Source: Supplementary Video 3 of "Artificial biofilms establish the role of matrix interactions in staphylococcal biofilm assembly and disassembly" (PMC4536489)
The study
The authors mix free-floating (planktonic) Staphylococcus epidermidis RP62A with chitosan, a polysaccharide standing in for the bacterium's own matrix polysaccharide, to make biofilm-like constructs. They vary cell density, chitosan concentration and pH, and track the cells to study the mechanics of their surroundings.

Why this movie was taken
It shows the low cellular density construct: cells grown to OD600 = 1.0, mixed with 0.05 wt.% chitosan in tryptic soy broth with 1% glucose, pH 5.3, and left for about two hours before imaging. Other movies show cells without chitosan and constructs at other densities and pH. Cells are stained with Syto9 (green, nucleic acid dye); only green is seen, and chitosan is not visible here. Single panel, after an opening title card. Confocal, 100x objective, one plane, field about 31 x 31 µm. The methods describe time series of 150 images at 15 frames per second (about 10 s); the playback speed of this file is not stated and no clock is printed. Scale bar 5 µm.

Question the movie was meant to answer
How, and how much, do individual cells and groups of cells move in this mixture during the recording?

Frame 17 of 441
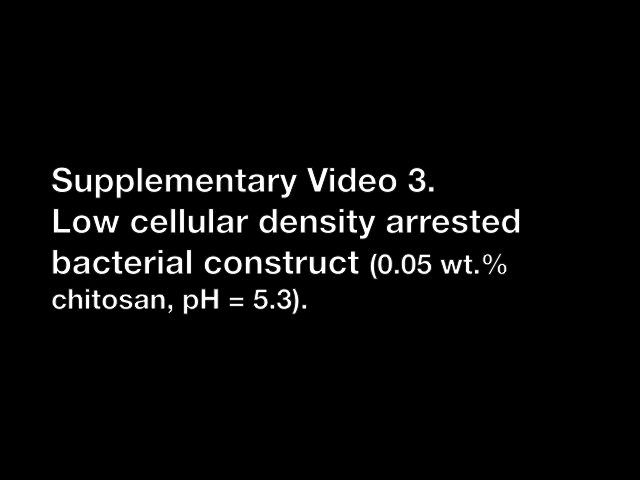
Staphylococcus epidermidis is a non-motile coccus, roughly a micrometre across, with no flagella, so a cell in still fluid moves only by thermal jostling. A free cell of that size in water should wander several micrometres in about 10 s, and departures from this report on its surroundings. In natural biofilms of this species, cells are held together largely by PIA, a poly-N-acetylglucosamine that becomes partly cationic once some of its acetyl groups are removed, along with proteins and extracellular DNA. Chitosan, a glucosamine-rich polymer with a different sugar linkage, stands in for PIA here. At pH 5.3 most of its amines should be protonated, yet it may lie near its solubility limit: chitosan precipitates from another rich broth at pH 6 and above (PMC5007360), and the authors' caption calls the chitosan in this sample unstable. It could bridge the negatively charged, teichoic-acid-bearing cell walls as dissolved chains, or come out of solution and bind cells into a solid-like material. The experiment asks whether dilute cells with a little chitosan diffuse freely, join clusters that move as units, or are trapped by a network or by attachment to the glass. Syto9 will reveal the cells, while the chitosan must be inferred from their motion.

This frame is only the title card, so no cell is visible and its state cannot yet be judged. "Arrested" is the authors' label, to be tested against the cells' movement.

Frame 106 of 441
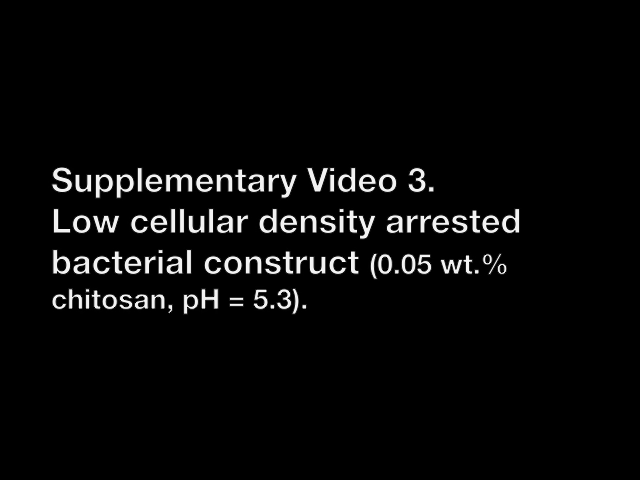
The bacteria are still out of view: the title card continues through this interval, so nothing can yet be said about how the cells move or how they are grouped. These frames also do not count as elapsed time for the construct, because recording of the cells has not begun in the movie.

When the cells appear, the useful test is how they move relative to one another. Cells bridged into a free-floating cluster should keep their spacing while the whole cluster drifts and turns, whereas cells held in a sample-spanning network or stuck to the glass should only jiggle about fixed positions. Unbound cells should wander independently and slip in and out of the single focal plane. Since the construct had about two hours to assemble before imaging, any clustering present at the start would have formed before the movie and would not be seen happening.

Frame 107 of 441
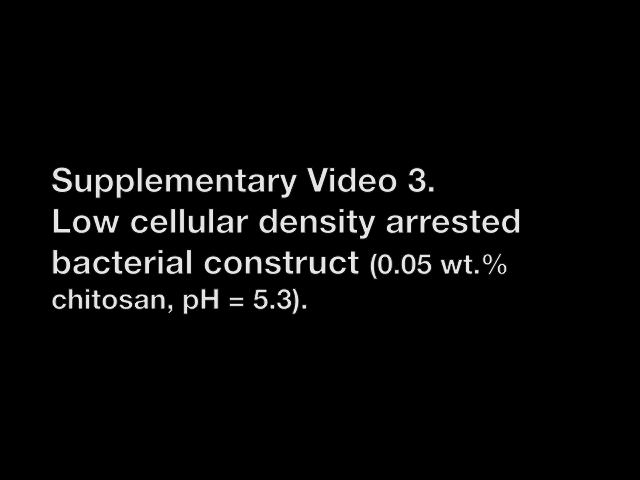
The bacteria are still not visible, so this interval gives no evidence about their motion or grouping. Only the title lettering has dimmed slightly, which probably marks the start of a fade into the recording. If the cells do emerge through a fade, their early rise in brightness would come from the editing and should not be read as Syto9 uptake or as cells moving into the focal plane. Their motion and relative brightness can be judged only once the fade is complete.

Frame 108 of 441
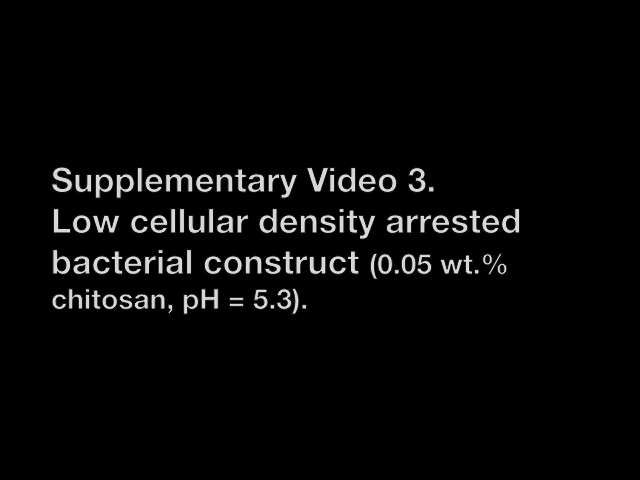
The bacteria are still hidden, so the construct's behaviour over this interval remains unknown. The title dims a step further, which supports the earlier reading that an editing fade has begun, and no Syto9-stained cell shows through it yet. The dimming says nothing about the cells or their stain, and whether chitosan holds them in place has yet to be tested.

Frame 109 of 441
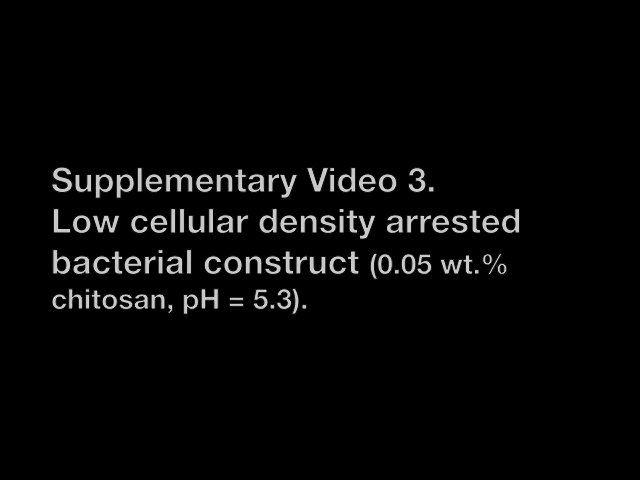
The bacteria have still not come into view, so this interval adds no evidence about whether chitosan holds the cells in place, links them into drifting clusters or leaves them free. The title card simply fades by another even step with no Syto9-stained cell showing through, a third consecutive dimming that makes an editing fade all but certain. Nothing about the construct can be read from it, and the cells' motion remains to be judged once the recording itself appears.

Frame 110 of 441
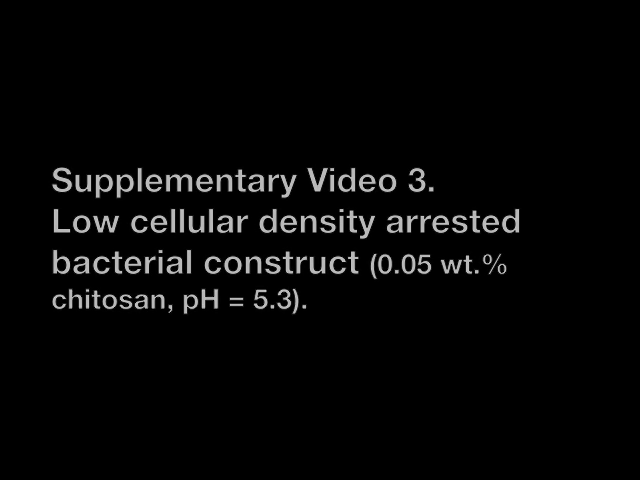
The bacteria remain out of view, so this interval says nothing new about whether chitosan pins the cells, links them into drifting clusters or leaves them free to diffuse. Only the title card continues its even fade, with no Syto9-stained cell yet showing through it. This tells us about the editing and not about the construct, and the cells' grouping and motion still await the first frames of the recording itself.

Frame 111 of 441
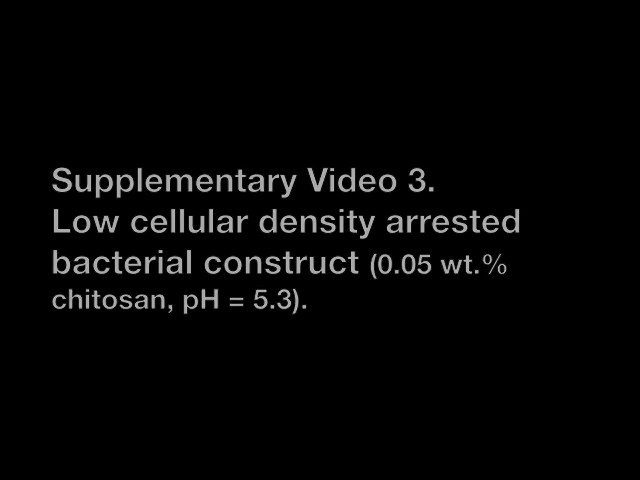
The bacteria are still not in view, so this interval adds no evidence on whether chitosan pins the cells, links them into drifting clusters or leaves them free to diffuse. The title card dims by one more even step with no Syto9-stained cell showing through it, which continues the editing fade and reports nothing about the construct. The cells' arrangement and motion can be read only once the recording itself appears.

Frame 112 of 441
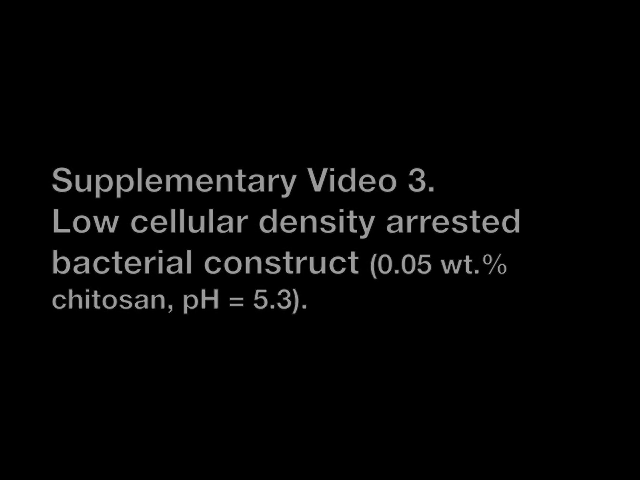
The bacteria have still not come into view, so nothing new is learned here about whether chitosan pins them, joins them into drifting clusters or leaves them free to diffuse. The title card dims by another step with no Syto9-stained cell showing through, so the change belongs to the editing fade and carries no information about the construct. The cells' grouping and motion remain to be judged from the recording itself.

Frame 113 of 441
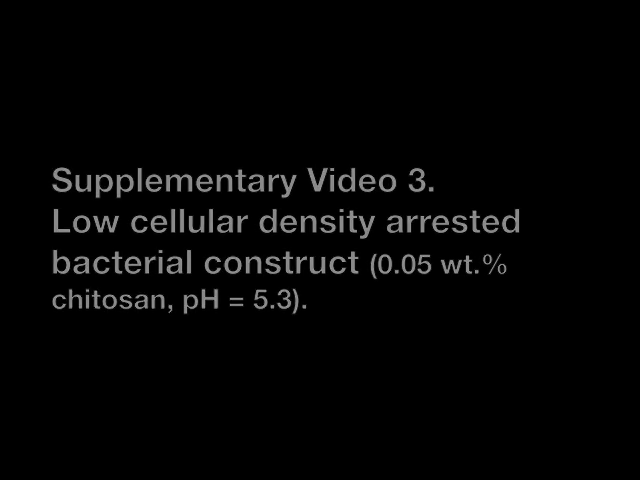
The bacteria are still out of view, so this interval gives no evidence on whether chitosan pins the cells, links them into drifting clusters or leaves them free to diffuse. The title card fades by one more step with no Syto9-stained cell showing through it, which is a change in the editing and not in the construct. The cells' grouping and motion can be judged only when the recording itself appears.

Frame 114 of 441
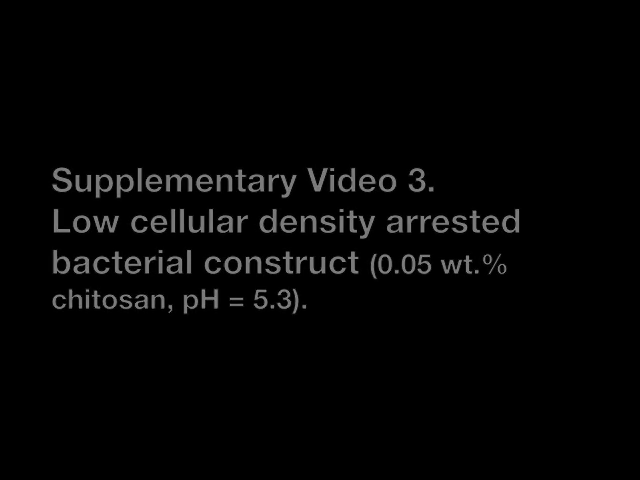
The bacteria are still out of view, so this interval adds nothing on whether chitosan pins the cells, links them into drifting clusters or leaves them free to diffuse. The title card dims by one more step with no Syto9-stained cell showing through it, which belongs to the editing fade and not to the construct. The cells' arrangement and motion remain to be judged once the recording itself appears.

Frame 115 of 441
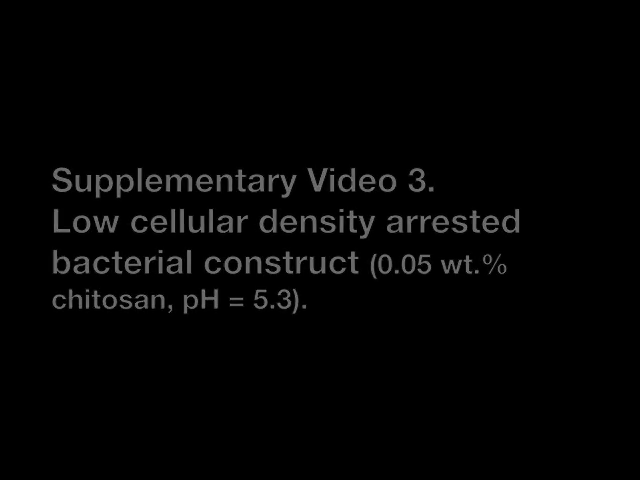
The bacteria are still out of view, so their grouping and motion in the chitosan mixture remain untested. Only the title card dims by another step, with no Syto9-stained cell showing through, so the change is part of the editing fade and says nothing about the construct.

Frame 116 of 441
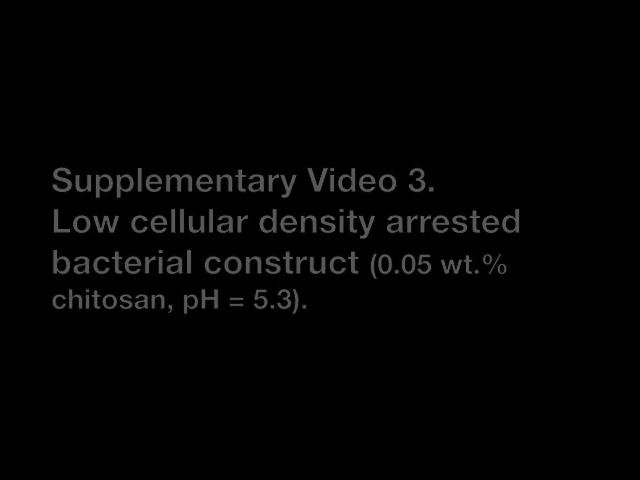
The bacteria are still out of view, so this interval leaves open whether chitosan pins the cells, links them into drifting clusters or leaves them free to diffuse. The title card fades by one more step with no Syto9-stained cell showing through it, which is editing and carries no information about the construct.

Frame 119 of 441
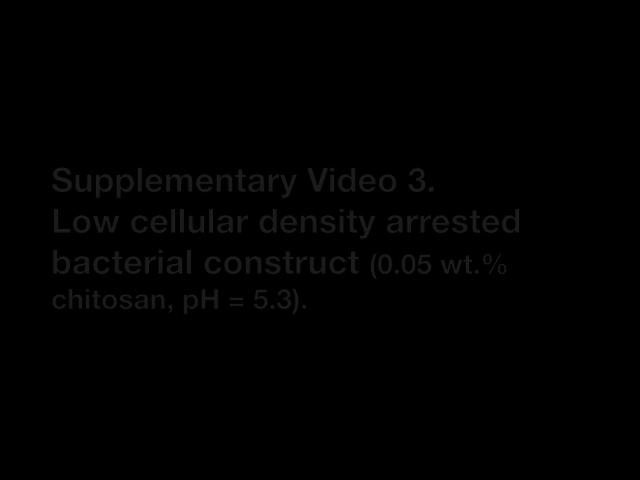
The bacteria are still out of view, so their grouping and motion in the chitosan mixture remain untested. The title card has now faded almost to black with no Syto9-stained cell showing through it, even at this low level of lettering. The fade is therefore probably going to black first, with the recording following, rather than blending the title directly into the cells. No construct time has elapsed, and the first frames of cells will set the starting positions against which any drift, rotation or jiggling has to be measured.

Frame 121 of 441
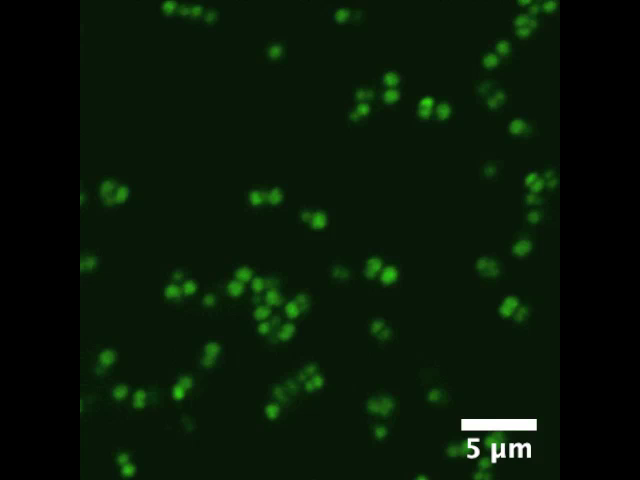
The bacteria come into view as a sparse population already sorted into small groups: a few apparent singles, many pairs, trios and tetrads, short strings, and one loose cluster of about a dozen cells spanning roughly 5 µm. Many of the roughly 1 µm cocci sit as closely pressed halves split by a dark line, which probably marks a division septum or freshly separated daughters. Staphylococci divide in successive perpendicular planes and often stay attached, so pairs and tetrads need no chitosan to explain them. The larger cluster and strings more plausibly involve bridging by chitosan, or by the cells' own adhesins, during the two hours before imaging.

Groups lie several micrometres apart, so any network joining them would have to be carried by unseen polymer rather than cell contacts. Fainter cells probably lie partly above or below the plane. This first view shows arrangement only; it sets the reference positions, and whether the cells are arrested remains untested.

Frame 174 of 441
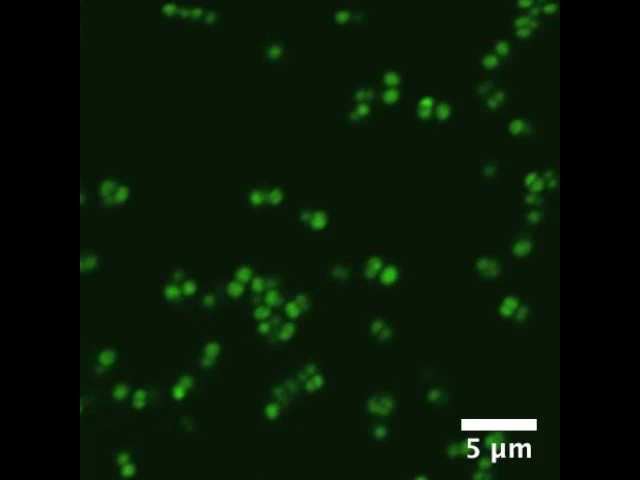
The cells are held in place: singles, pairs and the loose cluster all keep their positions to within about 0.1 µm, and no pair or tetrad turns. This interval spans about 1.7 s, taking 15 images per second. A free micrometre-sized coccus in water should wander about 1.7 µm in that time, so Brownian motion is strongly suppressed. The slight downward shift and flattening of cells at the top edge is probably a scanning distortion.

The stillness argues against both free cells and drifting clusters. Isolated singles stay as still as clustered cells, so contact with visible neighbours cannot be what holds them. Faint cells also keep their brightness, which suggests that they are not moving in depth either. A chitosan network between the cells could explain this, as could attachment to glass through chitosan or the cells' own adhesins. Faint, probably out-of-plane cells that stay still fit a network somewhat better, but one plane cannot settle it.

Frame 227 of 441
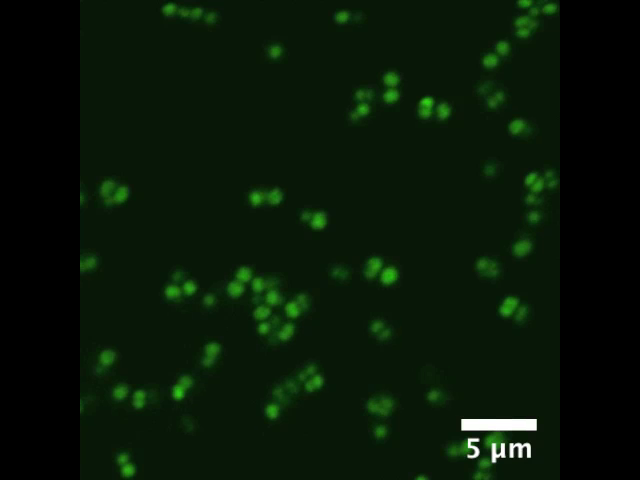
The bacteria stay locked in place: singles, pairs, tetrads and the loose cluster keep their positions, orientations and spacing, with typical displacements of only about 0.02 µm and none above 0.1 µm, and no net displacement building up since the previous frame. Cells slowed only by a thicker fluid would keep wandering further with time, so the lack of build-up favours elastic confinement or firm attachment, although a very viscous medium could look the same over a few seconds.

If a polymer network is the restraint, it must be stiff enough to resist thermal forces closely. Holding a micrometre-sized coccus to about 0.01 µm along each axis would take an elastic modulus of at least a few pascals. That is still very soft, and a chitosan gel linked through the cells could plausibly supply it. The faint cells neither brighten nor vanish, so there is still no sign of movement in depth. Glass attachment remains possible, and no cell visibly divides, joins or leaves a group.

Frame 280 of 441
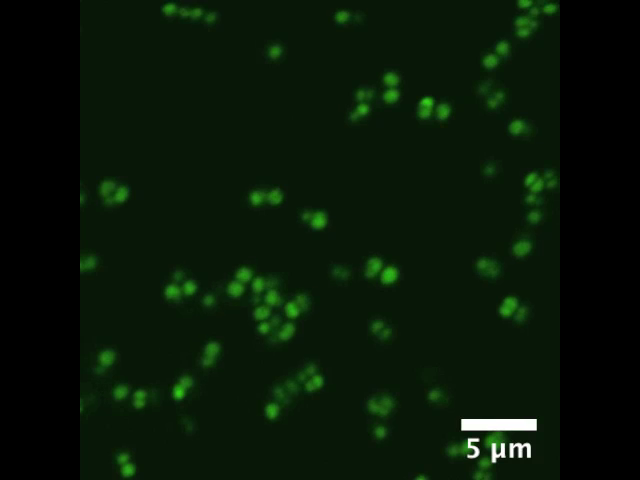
The bacteria remain arrested: over this interval singles, pairs, tetrads and the loose cluster keep their positions and orientations, and small differences in outline or brightness are no larger than frame-to-frame flicker. The cells have now been in view for about half the recording, some 5 s, and still no displacement accumulates.

That persistence weakens the very viscous alternative. Free micrometre-sized cocci that move only about 0.03 µm in 5 s would need a fluid roughly ten thousand times thicker than water, whereas 0.05% dissolved chitosan alone would probably thicken the broth only a few-fold. The cells are therefore more likely tethered, either in an elastic network of chitosan and cells or on the glass. Within the loose cluster, the gaps between cells neither close nor widen, so its members are not rearranging. The network and glass explanations remain unresolved.

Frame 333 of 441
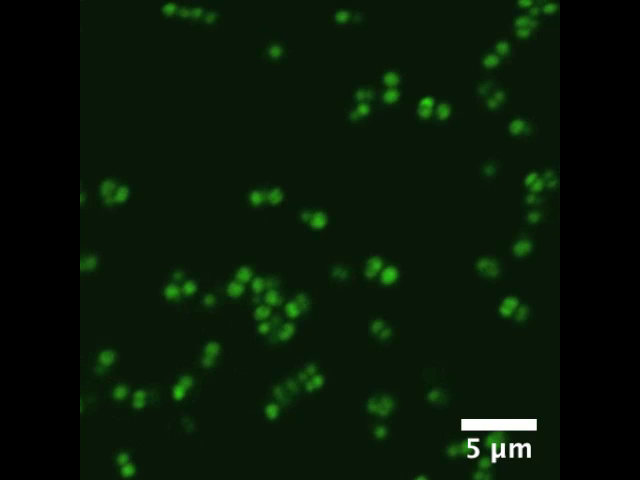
The bacteria stay arrested: singles, pairs, tetrads and the loose cluster keep their positions and orientations through about two-thirds of the recording, perhaps 7 s if the file covers the full series. No cell makes a brief excursion and returns, and none breaks loose, so the bonds holding them are not visibly letting go on this timescale.

The fixed orientations add a clue. A pair held by one flexible tether could still swing and twist under thermal jostling, yet the pairs and short strings do not turn by more than about a degree. Each is therefore probably held at several points. Protonated amines binding negative cell-wall sites could supply many contacts, but charge alone is a doubtful explanation: in the authors' companion recording of the same mixture brought to pH 4.4, where the amines should be still more protonated, most cells wander. Poorly soluble chitosan setting around and between cells fits that pH dependence better. Broad adhesion to the glass would also prevent turning, so this does not separate network from glass. No division or regrouping is seen, as expected over seconds.

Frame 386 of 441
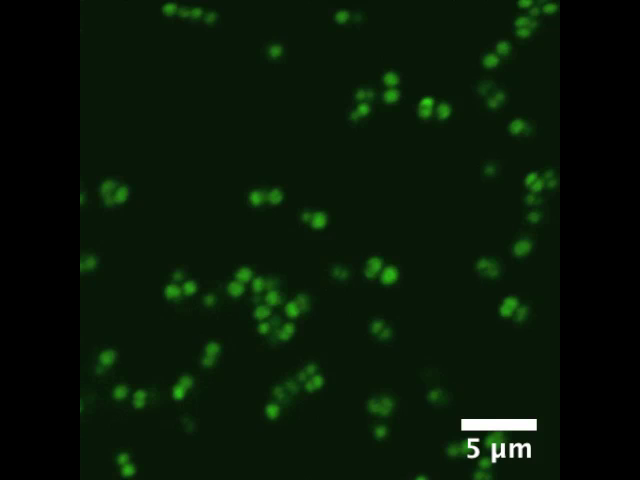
The bacteria remain arrested through about four-fifths of the recording, perhaps 8 s if the file covers the full series. Singles, pairs, tetrads and the loose cluster keep their positions and orientations, and the faint cells show only flicker.

The arrest is also uniform: no cell crosses the open gaps or enters or leaves the focal plane. A patchy network with large fluid-filled pores would be expected to leave some singles rattling about, so whatever holds the cells seems to reach essentially all those in view, even at this low density.

The two-hour wait bears on the remaining ambiguity. A coccus slightly denser than the broth should sink roughly 0.05 µm per second, or a few hundred micrometres in that time. Cells still suspended well above the glass would therefore need a supporting network, whereas settled cells could simply have stuck. The plane's height is not given, so both explanations stand.

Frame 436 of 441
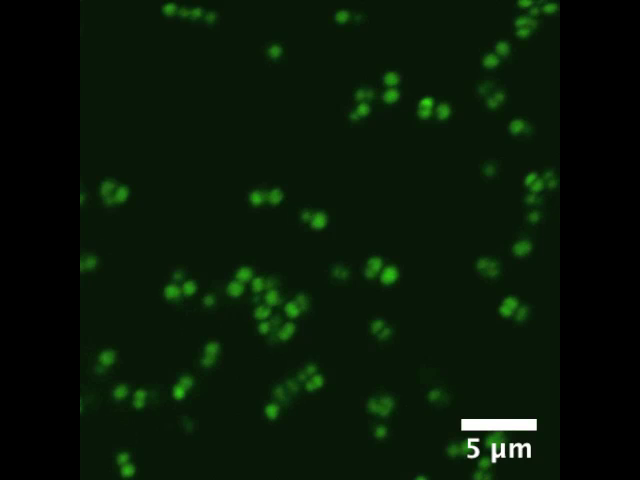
The bacteria finish the recording still arrested. Singles, pairs, tetrads and the loose cluster have the same positions and orientations as before, and the small changes in outline within the cluster are only flicker. The field as a whole does not drift either, so if a network holds the cells, it is probably anchored to the chamber or too extensive to move over these seconds, unlike a floating gel fragment.

For the movie's question, neither individual cells nor groups move by more than about 0.1 µm, even at low density. The stillness does not mean the cells are dead: this species cannot swim, Syto9 stains living and dead cells alike, and division takes far longer than 10 s. In the authors' companion recordings most cells wander without chitosan, and also with the same chitosan dose at pH 4.4, so the hold appears to need chitosan and to weaken with acid. That favours partly insoluble chitosan as the likely restraint over the cells' own adhesins. It could act as a network or as glue to the glass, and imaging well above the glass would separate these.

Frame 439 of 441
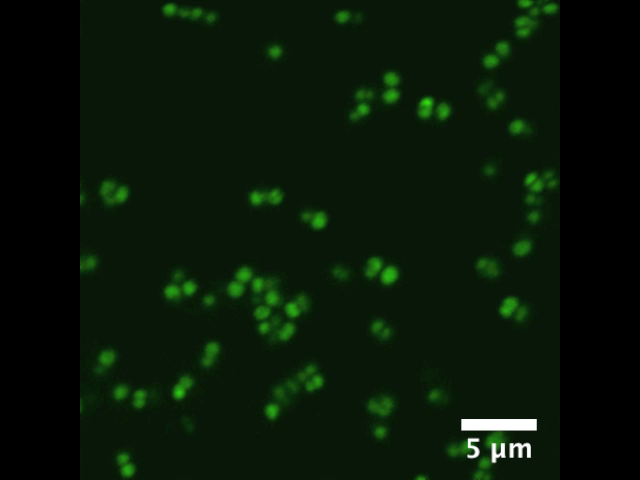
The bacteria stay arrested in the last moments of the recording: singles, pairs, tetrads and the loose cluster keep their positions and orientations, and the slight changes in cell outline are no more than flicker.

Even so short an interval is informative. These frames are probably successive images about 0.07 s apart, in which a free single coccus in water would already shift by about 0.3 µm, a third of its own width, yet isolated singles show no such step. Their restraint is therefore tight at short times as well as over the whole recording, leaving no room for cells to rattle inside loose polymer cages. That fits cells bound directly, probably by chitosan clinging to their walls, better than cells merely enclosed by a mesh. It does not show whether the other end of that bond is a polymer network or the glass.

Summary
*S. epidermidis* cannot swim, so its cells move only by thermal jostling unless something restrains them. Chitosan stands in for the species' own matrix polysaccharide PIA. At pH 5.3 it should be largely protonated and able to bridge negatively charged cell walls, but the authors' caption describes it as unstable in this sample, and in another rich broth chitosan precipitates at pH 6 and above (PMC5007360). The title card and its fade occupy the movie to about frame 119, and the bacteria are first seen at frame 121. They are already arranged as singles, pairs, tetrads, short strings and one loose cluster of about a dozen cells, so any assembly happened during the two hours before imaging. From frame 121 to 439, about 10 s at 15 images per second, the cells keep their positions, orientations and spacing. Faint cells, probably partly out of plane, neither brighten nor vanish beyond flicker. The cells are therefore held, probably at several points each by poorly soluble chitosan, either in a sample-spanning network or on the glass. No division, joining or detachment is seen.

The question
Neither individual cells nor groups move measurably. Away from a scanning distortion at the top edge, displacements between sampled frames are typically 0.02 to 0.03 µm, about the measuring error, and stay below 0.1 µm. They do not grow with time, pairs turn by no more than about a degree, and the whole field does not drift. A free micrometre-sized coccus in water would wander about 4 µm in 10 s. Frames 121, 174, 227, 280, 333, 386, 436 and 439 show this, and 227 against 439 shows it plainly. The stillness also holds between successive images, where a free coccus would step about 0.3 µm. The movie answers how much the cells move clearly, down to that limit. It answers why only partly, because the polymer is invisible and the height of the plane is not given. The companion recordings help: most cells wander without chitosan, and also in the same low-density mixture brought to pH 4.4, although a few there stay fixed. The hold therefore appears to need chitosan and to weaken in acid. Since acid protonates chitosan further, simple charge bridging is a poor sole explanation, and the authors' chitosan instability fits better. None of this separates a network from chitosan glue on the glass.

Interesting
First, some cells form short strings and an open, loose cluster, although staphylococci divide in successive perpendicular planes and tend to form compact packets. This could mean that cells or pairs collided and stuck through polymer bridges without rearranging. Confidence is moderate; imaging assembly from mixing, with labelled chitosan and a chitosan-free control at the same density, would test it.

Second, many cocci appear as pressed halves split by a dark line, suggesting septa or unseparated daughters. Cells may have been dividing when arrested, or chitosan may hinder daughter separation. Confidence is moderate for septa, low for hindrance; wall and membrane stains with hours-long imaging, with and without chitosan, would tell. A viability stain is also needed, because chitosan above 0.005% killed *S. epidermidis* over 18 hours in another broth (PMC5007360).

Third, isolated singles stay as still as clustered cells, even across gaps of several micrometres. A continuous unseen network of at least a few pascals could explain this, as could adhesion to glass. Confidence is high in the stillness, low in the cause; z-stacks far from the glass, passivated coverslips and embedded tracer beads would separate them.

